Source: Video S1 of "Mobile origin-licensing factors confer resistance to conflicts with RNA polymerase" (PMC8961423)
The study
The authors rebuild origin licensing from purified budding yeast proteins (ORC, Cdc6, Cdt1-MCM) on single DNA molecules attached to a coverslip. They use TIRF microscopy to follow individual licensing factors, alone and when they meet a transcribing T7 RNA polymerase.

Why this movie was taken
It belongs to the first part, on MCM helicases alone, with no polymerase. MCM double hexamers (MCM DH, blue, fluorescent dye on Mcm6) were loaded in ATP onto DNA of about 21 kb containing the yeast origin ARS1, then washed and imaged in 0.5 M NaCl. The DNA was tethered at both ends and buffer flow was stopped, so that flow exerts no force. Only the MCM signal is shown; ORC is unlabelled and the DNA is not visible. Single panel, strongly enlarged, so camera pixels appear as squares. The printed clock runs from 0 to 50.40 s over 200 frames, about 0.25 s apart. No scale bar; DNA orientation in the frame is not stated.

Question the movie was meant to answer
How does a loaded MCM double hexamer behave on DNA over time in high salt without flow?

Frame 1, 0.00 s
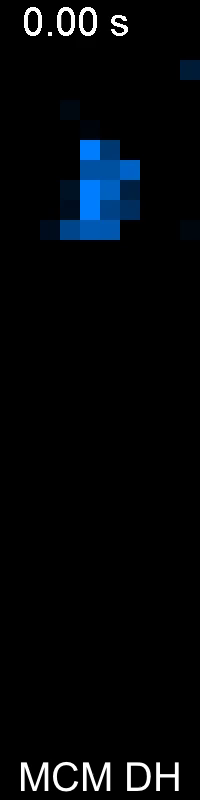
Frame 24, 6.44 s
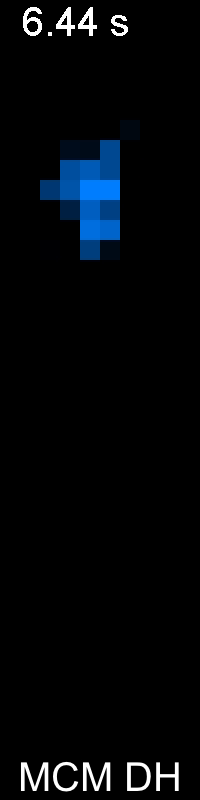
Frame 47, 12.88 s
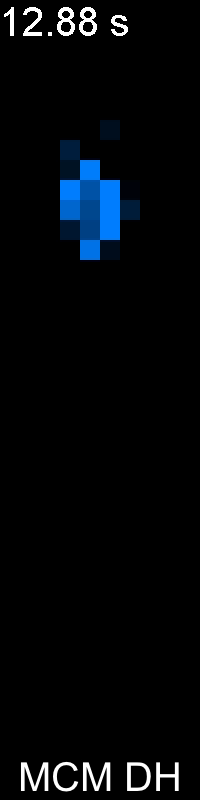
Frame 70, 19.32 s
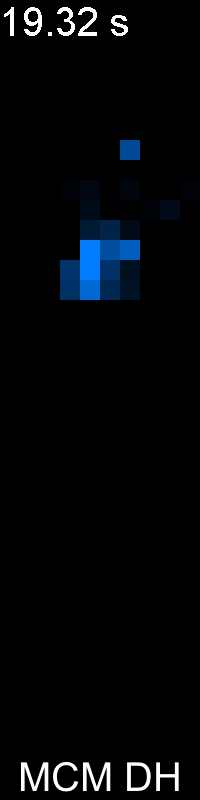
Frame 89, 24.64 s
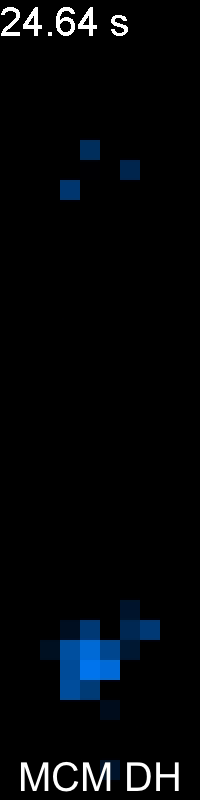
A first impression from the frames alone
Abrupt switch from an 18 s hold to fast diffusion, with a brief loosened stage. Seen: the Mcm6 focus stays within about a pixel until about 18.2 s. It then dims and shifts (18.48 s), sits about its own width further along (19.32 s), is smeared over the old and new sites (20.16 s), and leaves for good from about 20.4 s. Afterwards it can cover five or six pixels in one 0.28 s frame. A complex with one constant mobility should not look fixed for 18 s and then behave like this, so two states are likely. On its return at 30.2 s it stayed less than about half a second, so the restraint was apparently gone or did not re-form. Inference: possible causes are loss of a salt-sensitive contact (residual ORC, or the MCM channel with DNA), release from the surface or from a neighbouring MCM, a ring conformational change, or residual flow that held the rings against a block or tether until it died away. The smeared stage could be rapid rattling before escape or slackening of the DNA.

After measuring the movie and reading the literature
Origin-held MCM lets go and slides fast
In this movie of one molecule, a helicase complex held at a yeast replication origin abruptly starts sliding freely along the DNA, which is what the paper itself reports and plots.

The tests that would name the cause of this release cannot be run: ORC is unlabelled, the DNA is unseen, and no flow record or neighbouring molecules are available. What can be said concerns one molecule in one movie.

A labelled MCM complex sits at one place and then lets go. For 66 frames the focus moves little more than localisation error (SD 0.34 row). From frame 75 its step variance along the DNA is about thirty times larger, with no change across the DNA. One change point at 18.2 s is far outside what shuffled steps give. The later steps have the correlation expected of Brownian motion blurred by the exposure, so no drift is needed. The hold position, about 4.9 kb on an inferred scale, matches ARS1.

The details need corrections. The hold is not fully quiet: at 3.08 s the focus stretches several pixels and is back in the next frame. The 2.2 s 'loosened stage' is a real shift of about 1.8 rows but not clearly a separate state. It is not significantly broadened and the segmentation does not choose it. Free diffusion reflected at the origin stays as close in 8% of simulations, though as tight in only 1.6%, so a brief caged state is not excluded. The 18 s is not a lifetime, because the salt wash came before the first frame.

The source paper already makes the finding. Its section heading and the movie legend say that MCM double hexamers can switch to a diffusive mode. Figure 1G plots this molecule, and a hold followed by diffusion appears in 2 of its 3 kymographs. Only 1% of 2120 complexes diffuse. Flow was stopped before imaging, which makes residual flow unlikely without excluding it. Earlier optical-trap work found loaded MCM in high salt moving more than a thousand times more slowly, a difference the source mentions.

One feature is not discussed in the passages I read. A faint fixed focus stays near the origin after departure, to the end of the movie. It could be a second labelled complex or a dye on the glass. Its amplitude is 0.12-0.30 of the summed signal according to the background assumed, and fits do not show it during the hold. I therefore withdraw the idea that it explains the dimming; the cause of the dimming is open. The slider never goes beyond the origin, but chance gives this in 3-23% of simulations depending on the starting frame, and a Figure 1G molecule without a visible leftover is also one-sided. The raw high-salt data that the authors deposited would be the place to test it.

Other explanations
1) Residual flow holding the complex until it dies away: about 0.05. Against: Methods say flow was stopped before imaging; the free steps fit undirected diffusion; 99% of 2120 complexes are non-diffusive, so no joint release. Untested: valve record. The differing release times in Figure 1G are weak evidence, since time zero is cropped and the fields may differ.
2) Stage or focus event: about 0.03. Against: lateral position shows no jump, and the faint focus stays put afterwards. It could not be followed before departure.
3) Unsticking from the coverslip: about 0.15. For: DNA and surface were not imaged, and lateral variance is equally small before and after, so it cannot discriminate. Against: hold site matches ARS1.
4) Release from a neighbouring labelled complex that stays behind: about 0.15, compatible with the main explanation. For: faint fixed focus near the origin; without it in the model the hold is brighter than the free spot at all four backgrounds (p < 1e-10). Against: adding it does not improve the fit of the hold frames (better in at most 14 of 33 sampled, 0-14 across backgrounds), so its presence before departure is not shown; it may be a dye on the glass.
5) Genuine caged intermediate, frames 67-74: about 0.25. For: tight mean position shifted 1.8 rows. Against: no significant broadening, not chosen as a segment, post hoc.
6) Constant mobility throughout: excluded by the shuffle test.

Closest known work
Nearest: PMC8961423 (the source, opened), same molecule and same claim; nothing is left as new in the main finding. What is left is small: the one-frame excursion at 3.08 s, the 2.2 s stay beside the origin, and the faint leftover focus, each seen once.
PMC7998030 (Sanchez 2021, opened): loaded MCM single and double hexamers on DNA in high salt move at 0.0023 kb^2/s, so a far slower mode; its 'static and then diffusive' class is for ORC. It cites bulk sliding off 1 kb linear DNA with a 10 min half-life.
PMC10593741 (passages opened): slow and fast ORC populations with and without a chromatinized origin; no fast high-salt MCM release in the passages read.
PMC11748629 (abstract only): MCM translocation away from ORC during loading, a different process.

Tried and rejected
Three-segment mobility with a break at frame 74: not selected. Slower mobility near the origin: rms step 2.5 at rows 8-14 (7 steps) against 2.5 at 14-26, no difference. Broadening during frames 67-74: p = 0.28. My first claim that the mover's brightness is constant: withdrawn, it depends on the assumed background. Leftover focus present during the hold: not shown by column tilt or by fit. Leftover as display noise: rejected against other track positions. One-sided barrier: weakened by re-simulation.

